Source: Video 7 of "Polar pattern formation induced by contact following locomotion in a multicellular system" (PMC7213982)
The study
The authors examine how populations of migrating Dictyostelium discoideum cells move together, and what part short-range cell-cell contact plays. They work with a mutant strain (KI) that lacks all chemotactic activity, and film populations and colliding pairs of cells.

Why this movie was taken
It shows a KI-background strain in which the tgrB1 gene is also knocked out. TgrB1 is a cell-surface adhesion molecule that binds a partner, TgrC1. Cells were starved on non-nutrient agar (spread at about 2-3 × 10^5 cells/cm²). In the microscopy protocol given for KI cells, probably also used here, a piece of agar is turned upside down on glass after about 16 h, so a layer of cells lies between agar and glass. Single-panel greyscale view, apparently phase contrast (20x objective in the protocol); no fluorescent marker is described for this movie. One image every 15 s for 1.25 h, played at 225 × real time; no printed clock. Scale bar 100 µm.

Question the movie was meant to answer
How are tgrB1-null cells distributed across the field, and how do they and their local density change over time?

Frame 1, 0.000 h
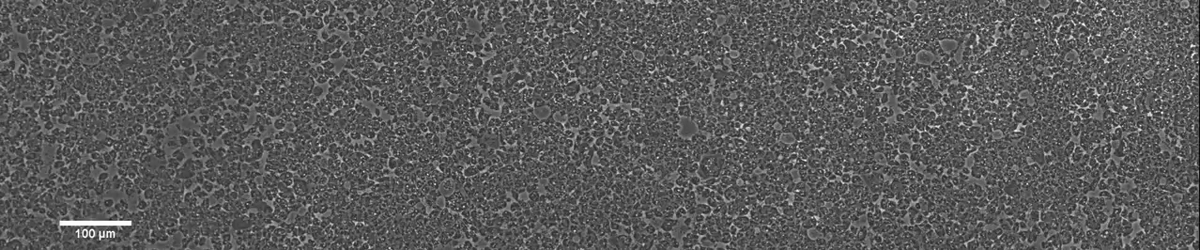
These starved Dictyostelium amoebae form a crowded layer, probably pressed between agar and glass, in which each cell crawls by pushing out actin-rich pseudopods. Starving wild-type cells normally relay cAMP pulses, chemotax toward them and stream into aggregates. KI cells lack that guidance, so any order among them must come from another source, such as contact with neighbours. TgrB1 on one cell binds TgrC1 on another, and in other work this pair supports cell-cell adhesion, signalling and kin recognition. With tgrB1 also deleted, the experiment asks whether cells that can still crawl and collide, but cannot make this contact, organise their movement or density over time.

At the start, the cells lie in a nearly confluent, disordered sheet. Individual dark, granular cells, roughly 10-15 µm across, touch on most sides and leave small, irregular cell-free gaps, outlined by phase halos. The gaps look somewhat larger and more frequent in some regions than others, but these variations are patchy: no dense band with a sharp front, no streams and no mounds stand out. Neighbouring cells show no obvious shared elongation. A single frame cannot show motion, so whether they are moving, and whether in a common direction, remains open.

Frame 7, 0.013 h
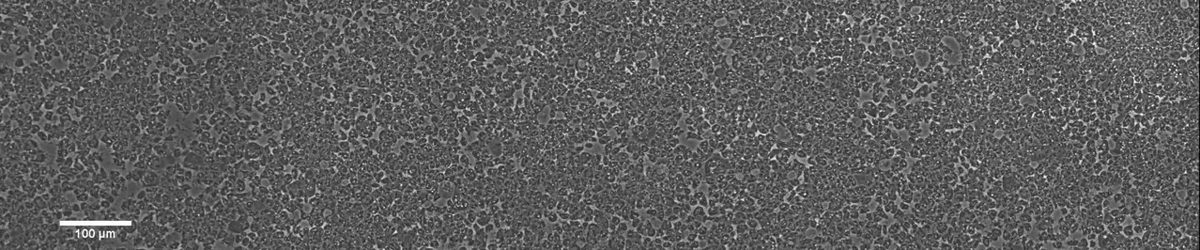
The cells are moving: within about 45 s the starved amoebae change shape and shift by a fraction of a cell length up to roughly one length, enough to redraw many of the small gaps between them. This pace fits ordinary pseudopod-driven crawling, so losing TgrB1 in the KI background has not stopped motility. In a looser part of the layer, a few cells that had been scattered among small clear spaces pull away or squeeze into their neighbours, and the spaces merge into one opening about 35-40 µm across. Elsewhere gaps narrow or close.

These changes look local and uncoordinated. No block of neighbours clearly shifts together, and no dense band has formed, though 45 s is too short to rule out slower collective drift. Some smooth grey patches keep an outline as they change shape, so they may be thinly spread cells, and not every patch need be cell-free.

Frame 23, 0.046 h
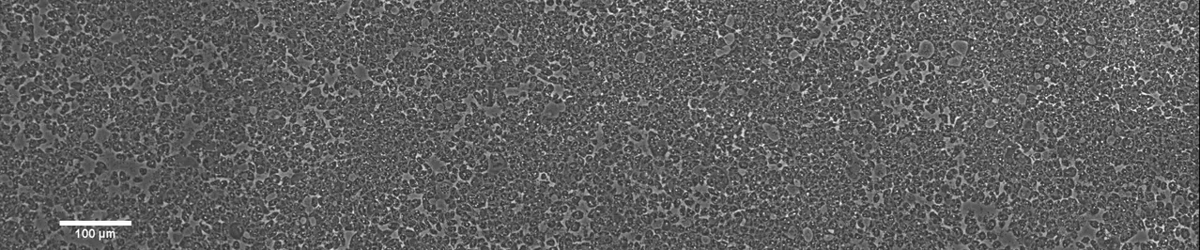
The amoebae keep crawling and exchanging neighbours, so over these two minutes the layer is reshuffled without becoming organised. Gaps open and close as cells move through them. The opening described earlier shrinks as cells crowd back in, while another widens nearby, so local loosening does not last or spread. No dense band, stream or shared direction of travel emerges.

Two smooth, pale bodies of roughly cell size, about 12-18 µm across, give a clearer view of contact. They approach, press together for roughly half a minute, pivot around each other, and end separated by at most a narrow gap. They stay distinct rather than merging, which favours flattened or rounded cells over pockets of fluid, though their identity is unproven. If they are cells, their brief contact is what weak adhesion without TgrB1 might produce, but one encounter cannot show this, and crowding by neighbours could also push them together and apart.

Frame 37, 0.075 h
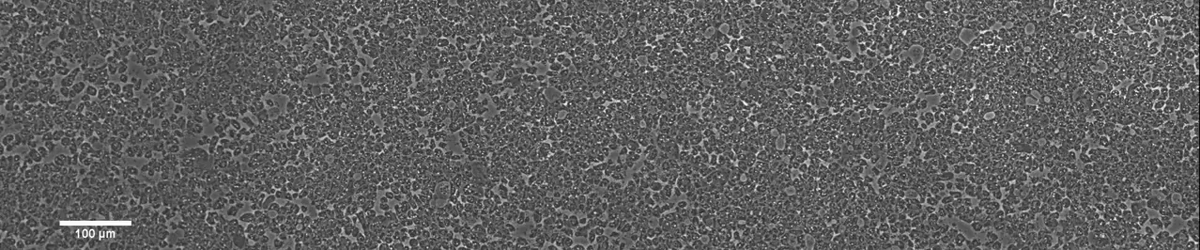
The amoebae keep reshuffling as they crawl and give way to neighbours, with no net build-up of order. A gap roughly 20-30 µm across opens between cells within one or two frames, a cell moves into it, and over the next minute neighbours crowd in until only narrow channels remain. Such quick refilling fits independent crawling in a crowded layer. No dense band, stream or shared heading appears, though under two minutes cannot exclude slow density change.

Two adjacent pale bodies, possibly the earlier pair, part company, their centres going from about 16 to 50 µm apart in roughly opposite directions. Each travels at about 10-15 µm/min, a normal amoeboid pace, so if they are cells, this contact left no lasting attachment or common direction. The larger one then meets a smaller body, and by the end their outlines look continuous. That weakens my earlier inference from bodies staying distinct: contact, coalescence or engulfment are all possible, and fluid pockets remain an option.

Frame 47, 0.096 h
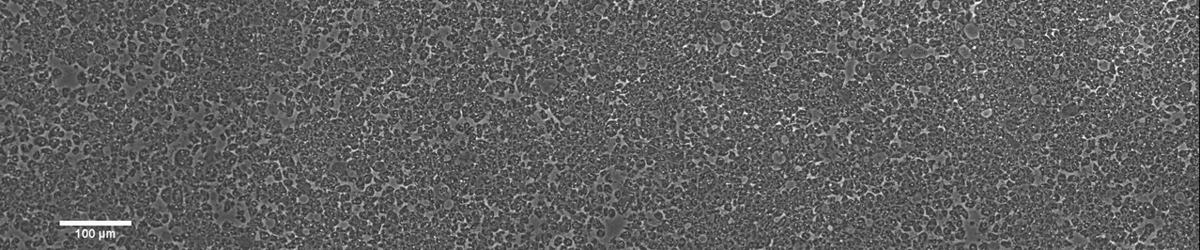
The amoebae continue to crawl and swap neighbours over these 75 seconds without gaining visible order. In the crowded region, cells squeeze a forked clear space down to narrow channels within about 45 s. A short distance away, others draw apart into an opening roughly 20-25 µm wide, which persists for several frames as neighbours reshape its edge. A similar or larger space opens in the looser part of the layer. These offsetting local changes fit independent pseudopod-driven movement, with no dense band, stream or common heading.

The large pale body hardly travels now. It goes from a lobed outline to a nearly round one about 17 µm across, while a small separate body appears beside it. This may be the one it met earlier, so full coalescence or engulfment now looks less certain; a separating contact or a split would also fit. Rounding could reflect a cell's cortical tension or surface tension in trapped fluid, so its identity, and any role for adhesion, remains unresolved.

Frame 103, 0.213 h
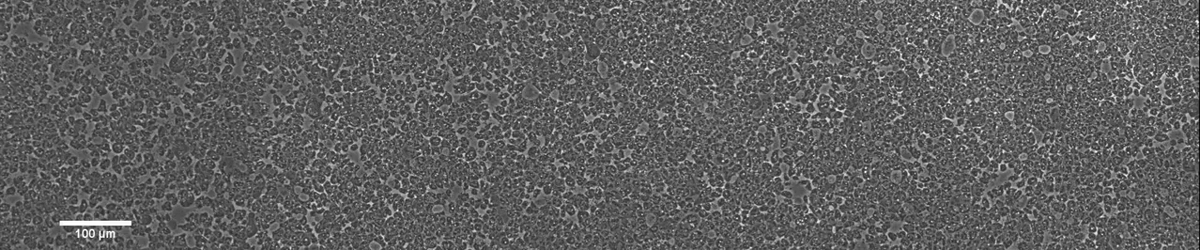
Over these seven minutes the starved amoebae keep exchanging neighbours, and the layer stays patchy rather than sorting into dense and sparse zones. In one crowded patch, cells reduce an elongated opening about 35 µm long to smaller spaces within roughly 70 s and then close it. Branched channels open nearby, and a looser cluster appears at the end. Gaps therefore turn over within a minute or two, as expected if cells push out pseudopods independently and loose spots are not reinforced. No dense band, stream or shared heading emerges. This is consistent with cells lacking both chemotaxis and TgrB1-TgrC1 contact, but the movie alone cannot assign the cause.

One pale body, roughly 20 µm across, probably persists throughout, shifting by little more than 10 µm as its outline goes from irregular or oval to nearly round. Dark, grainy material within it favours a large, flattened, poorly motile cell over a fluid pocket, though cells lying above or below could give the same texture.

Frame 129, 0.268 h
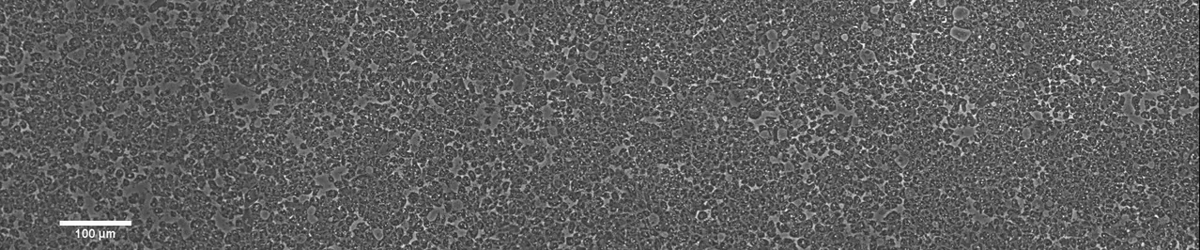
The amoebae again open a gap and crowd back into it, so loosening in the layer stays temporary even when a space grows to several cell lengths. In the densely packed region, cells around an opening about 20 µm wide draw apart over roughly 70 s, and separate spaces join into one about 50 µm long. It holds for about half a minute. Cells at its edge then push in, split it and leave branched channels. Cells entering individually fits independent pseudopod-driven crawling. No dense band, stream or shared heading forms across the field, as might be expected without TgrB1-TgrC1 contact, though this movie lacks the comparison strain.

Close by, two pale bodies touch, separate within about 30 s, then meet again and end with an almost continuous outline about 25 µm long. Contact is therefore reversible and need not mean fusion. One drifts at about 7 µm/min while another small body nearby hardly moves, which argues against bulk flow, but their identity is still open.

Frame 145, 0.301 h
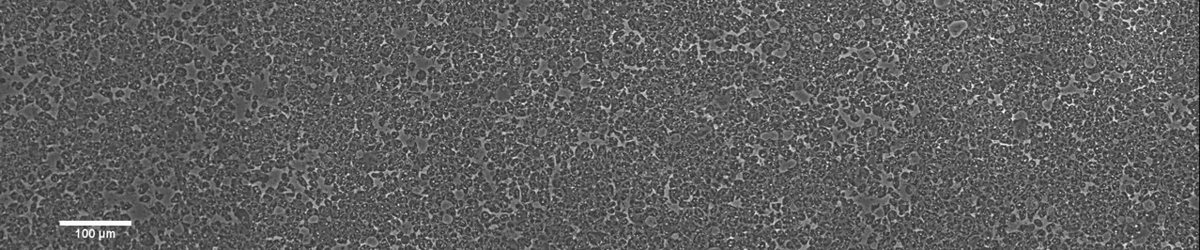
The amoebae keep refilling loose spots, so density still evens out locally. In the closely followed region, cells squeeze an opening about 25-30 µm across into a narrow channel within roughly 20-40 s. A second opening that widens nearby shrinks over the following minute, leaving mostly tight packing. No dense band, stream or shared heading forms.

One pale body travels about 20 µm in some 80 s, close to 15 µm/min, then nearly stops. A dark, smooth-looking, granular body, roughly 20 by 30 µm and so larger than its neighbours, comes into contact behind it, and the two stay pressed together to the end. This may be one large cell with a clear, organelle-poor front, or a large cell pushing or engulfing a smaller body. The pale body appears before the pairing is clear, so the single-cell reading is only a guess. A second dark body moves a similar distance, which supports large motile cells within the layer. Lasting contact here also means that not every encounter ends quickly, though adhesion cannot be inferred from it.

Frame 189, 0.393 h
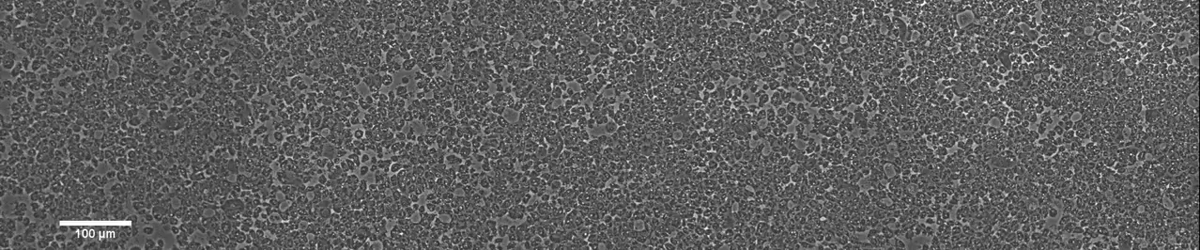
The amoebae keep opening and refilling gaps for these five and a half minutes, so most patches loosen and tighten without growing into lasting domains. In the closely followed region, cells close a group of openings by about two minutes. Others open elsewhere, and by the end much of the lower half is tightly packed while looser spots persist above.

One small part of the layer behaves differently. Near the middle of the field, cells in a patch roughly 100 µm across stay slightly more tightly packed than their surroundings, with about 8% rather than 10-11% open space, while the patch shifts steadily one way at about 10 µm/min. Smooth dark bodies, probably unusually large flattened cells, travel with it. It is far too weak and short to be a band, and no stream or shared heading spreads from it.

One grainy pale body, about 16 µm across, travels roughly 40 µm, alternating advances of up to about 15 µm/min with near stops. Another moves about 15-20 µm roughly the opposite way, and two smaller ones between them mostly stay put. Such divergent movement argues against bulk flow and favours flattened, self-propelled cells, although passing neighbours might push them.

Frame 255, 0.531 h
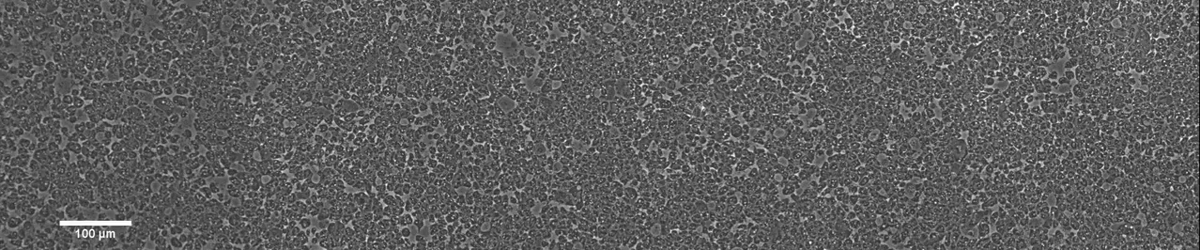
The amoebae keep crawling and rearranging for another eight minutes, so loose patches come and go while the population as a whole stays disordered. In the closely followed region, cells close openings at two sites within about three minutes, leaving fairly tight packing. They then draw apart again around the middle, and by the end a cluster of connected openings, the largest roughly 30-40 µm across, has formed where cells were nearly closed up at the start. Density there reverses direction, as expected if cells enter and leave independently.

The small tight patch near the middle of the field persists and keeps shifting the same way at about 10 µm/min, again with smooth dark bodies, probably large cells, within it. Ordinary cells inside it show little net drift, so the patch probably moves by cells joining and leaving around a few persistent movers rather than as a raft. No front spans the field and no common heading emerges. A faint straight step near one end stays put while cells rearrange, so it is probably image tiling rather than a density front.

One pale body, about 14 µm across, creeps at 5-7 µm/min, then seems to jump 25 µm in about 80 s, if it is the same body. This fits stop-and-go crawling, but passive displacement by neighbours remains possible.

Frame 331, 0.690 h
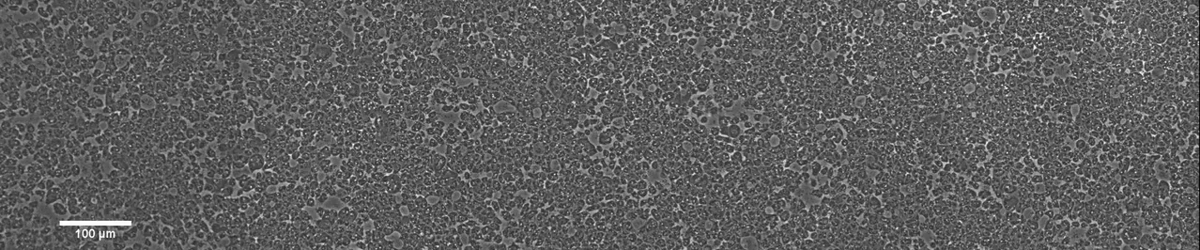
The amoebae keep loosening and repacking over these nine and a half minutes, and most of the layer gains no lasting density pattern. In the closely followed region, cells in the lower half draw apart within about 100 s, stay loose with branched openings for several minutes, then crowd together until that half is tightly packed. Over the last three minutes, cells above open a new cluster of spaces.

The travelling tight patch elsewhere in the field is the exception. It continues its course of about 10 µm/min, still roughly 100 µm across and still holding smooth dark bodies, with about 7-8% open space against 9-11% around it. Something therefore keeps this small group closer together while it moves, perhaps large persistent cells pressing through the layer. No wide band, stream or common heading forms.

In the closely followed region, two neighbouring pale bodies, if followed correctly, shift about 25-30 µm the same way over roughly three minutes. A large dark body, about 35 µm across, also drifts that way and then turns, while the pale body nearest it heads roughly toward it. The layer as a whole shows no net drift above about 1.5 µm/min, so bulk flow does not carry them; brief shared displacement by crowding neighbours remains possible without TgrB1.

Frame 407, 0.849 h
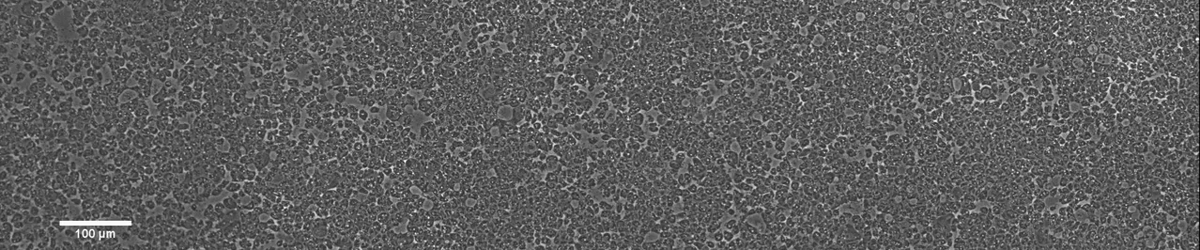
The amoebae shift local packing again over these nine and a half minutes. In the closely followed region, cells stay tightly packed for about three minutes. Those in the lower half then draw apart, leaving spaces up to roughly 30 µm across by about six minutes. That half remains loose to the end, with openings changing shape and position as cells partly refill them, while cells above stay close together. Loose patches can therefore outlast the individual gaps within them, which turn over in a minute or two.

Elsewhere the small tight patch is still travelling the same way at about 10 µm/min, led or accompanied by a smooth dark body that is probably a large cell. Its packing contrast remains slight, and it neither widens into a band nor recruits a shared heading from the cells around it. Apart from it, the layer is consistent with independent crawling without stabilising contacts.

One pale body, if correctly followed, stays nearly still, then moves about 30 µm in three minutes while elongating, as a stop-and-go cell would. A smooth dark body, 25-45 µm across, appears intermittently and may be an unusually large, flattened cell.

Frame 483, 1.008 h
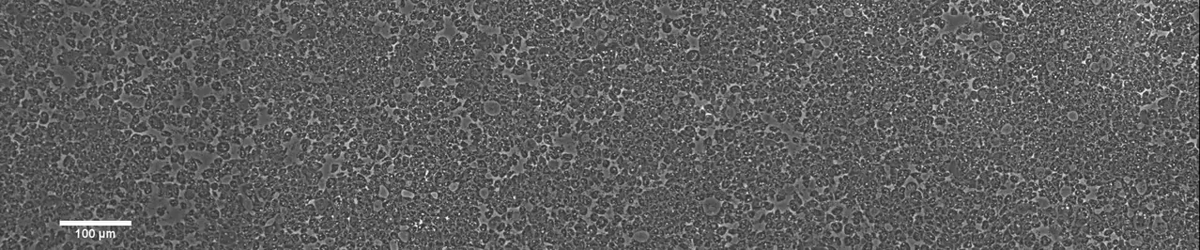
The amoebae keep shifting between loose and tight packing over these nine and a half minutes. In the closely followed region, cells around the middle begin loosely spaced. By about five minutes they have crowded together there, while neighbours below open separate spaces that later close. By the end most of the area is tight, with a few openings remaining above and to one side.

The travelling tight patch elsewhere is now fading: its open space rises to about 9%, closer to the 11% around it, although a smooth dark body continues along the same course. It has persisted for most of an hour without widening or aligning its neighbours, so local density can be carried across the layer here but is not amplified. No travelling band, stream or shared heading emerges.

One pale body, if followed correctly, travels roughly 90 µm at about 10-15 µm/min, keeping mostly one general direction after an early detour. A nearby pair separates but then stays roughly 20 µm apart with little net travel. This contrast favours a self-propelled cell over flow, and suggests that individual cells can move persistently without the population aligning.

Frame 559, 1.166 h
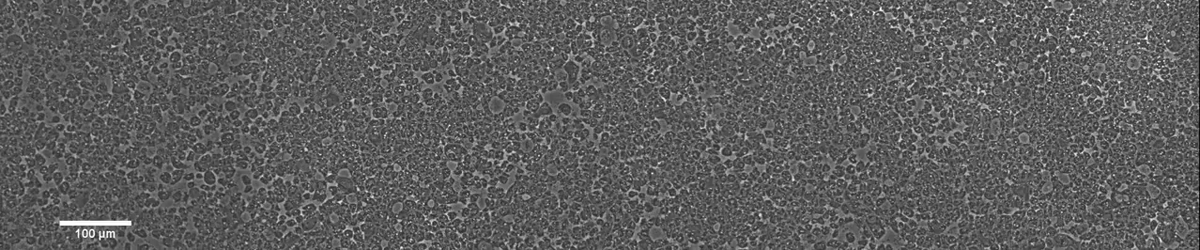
The amoebae again close up a loose spot and hold it tight for a while, so packing keeps fluctuating locally. In the closely followed region, cells first border connected spaces, including a smooth grey area about 40 µm long that could be a gap or a thinly spread cell. Within about 90 s they crowd in, and most of the region stays tight for several minutes before small openings return near the end. The small tight patch that had crossed part of the field is no longer clearly distinct from its surroundings, so even that longer-lived concentration disperses. No travelling band, stream or shared heading appears.

Two touching pale bodies, roughly 13 and 20 µm across, stay pressed together for at least 90 s, then part within the next 90 s to about 35-40 µm between centres, and end nearly 50 µm apart. Both contain dark, grainy material and change outline, which favours flattened cells. If so, even a sustained contact can release without TgrB1, although pushing by neighbours could also separate them.

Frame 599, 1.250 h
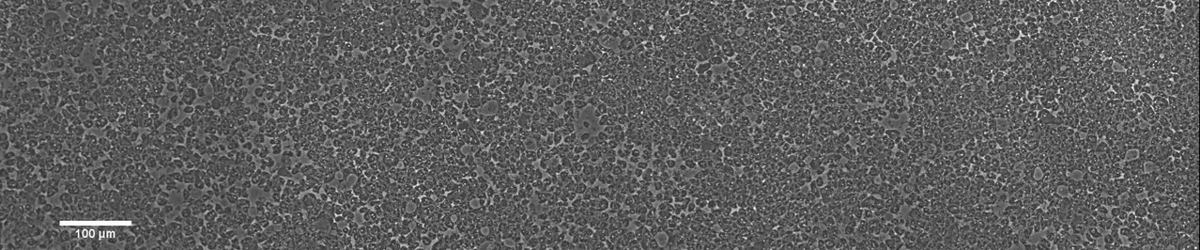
The amoebae end the movie much as they began, still motile and patchily packed. In the closely followed region, cells around the middle draw apart within the first minute into connected spaces spanning about 50 µm, then crowd back in over the next minute or so. Others below open a space roughly 35 µm long about two minutes later, then reshape it into branched channels. Across the field no band, stream or shared heading has emerged in 1.25 h; the one small tight patch that travelled through the middle was weak and has dispersed. Independent crawling without chemotaxis or TgrB1-TgrC1 contact would explain most of this. In the same study's film of the KI parent, a dense band does sweep the field, so the contrast points to TgrB1, though one field of each strain and no rescue leave that link open.

Two grainy pale bodies, about 15 and 20 µm across, shift only some 15-25 µm in five minutes, coming slightly closer without touching. Their outlines change from rounded to angular or elongated while neighbours rearrange around them. This fits flattened, slow cells better than material carried by flow, though their identity remains unproven.

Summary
These starved Dictyostelium amoebae form a crowded, nearly confluent layer in which cells crawl, probably by actin-driven pseudopods. KI cells lack chemotaxis, and deleting tgrB1 removes one half of the TgrB1-TgrC1 contact, so neither cue should align neighbours.

At 0 h the cells are packed in a disordered sheet with small, irregular gaps. They visibly reshape and shift within 45 s (0.013 h), so motility survives. Throughout, they open gaps, often 20-50 µm across, and usually crowd back in within a minute or two; larger loose or tight patches last several minutes (0.690-1.166 h) and then reverse. No part of the layer shows a sustained net drift above about 1.5 µm/min. The exception to this local turnover is one patch, roughly 100 µm across, that stays slightly tighter than its surroundings from about 0.17 to 0.95 h while travelling at about 10 µm/min, with smooth dark bodies, probably large cells, in it. It fades without widening. At 1.250 h the sheet is as patchy and disordered as at the start. Density therefore fluctuates without visible amplification, as expected if most cells move independently. Pale, grainy bodies, probably flattened cells, move in a stop-and-go manner at up to about 15 µm/min and can separate after contact.

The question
The tgrB1-null cells remain spread across the whole field as a nearly confluent layer with scattered small gaps. Local density changes continually on a scale of tens of micrometres, over one to several minutes, but no field-wide travelling band, stream, mound or shared heading appears in 1.25 h. The single weak travelling patch is local and short-lived.

In the same study's film of the KI parent, by contrast, a dense band spans the field's height and sweeps along it at about 30 µm/min, with cells inside it moving together at about 20 µm/min. At plate scale the parent shows many bands, while in the tgrB1-null plate initial dark spots fade and no bands are evident. Earlier work also described travelling soliton-like groups in non-chemotactic mutants and linked them to cell adhesion (PMC3725511).

The movie answers the descriptive question clearly at the scale of the field. It answers only partly for individual cells, because crowding prevents reliable tracking, and fading contrast limits any claim about small net density trends. The comparison with the parent makes TgrB1 loss the likely reason for the missing band, but one field per strain, without a rescued strain or matched density, cannot prove it.

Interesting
1. A tight patch travels about 10 µm/min for most of an hour without TgrB1. Ordinary cells inside it show little net drift, so it may be cells crowding around one or a few large, persistent cells rather than a miniature band; residual adhesion is another option. That it exists is fairly secure, its cause a guess. Multinucleate giant Dictyostelium cells made by other means remain polarised and motile (PMC12824319), so nuclear and membrane labels, with tracking of cells entering and leaving, would test this.

2. Loose patches outlast individual gaps. Density over a few cells is largely forgotten within two minutes, but over patches of about 80 µm it takes about five. Random crawling alone could produce this, or contact inhibition might slow mixing. The observation is secure, the cause open. The same correlations could be compared with a simulation of non-interacting cells.

3. Pale, grainy bodies, about 12-25 µm across, move, stop and change outline, and their contacts last from about 30 s to at least 90 s before release (0.046, 1.166 h). They may be unusually flat or large cells; fluid pockets are less likely. Other adhesion systems might hold them briefly, or neighbours may press them together. Confidence is moderate that some are cells, low on what ends the contacts. Sparse, mixed-label collisions, with and without tgrB1, would measure contact duration and subsequent headings.

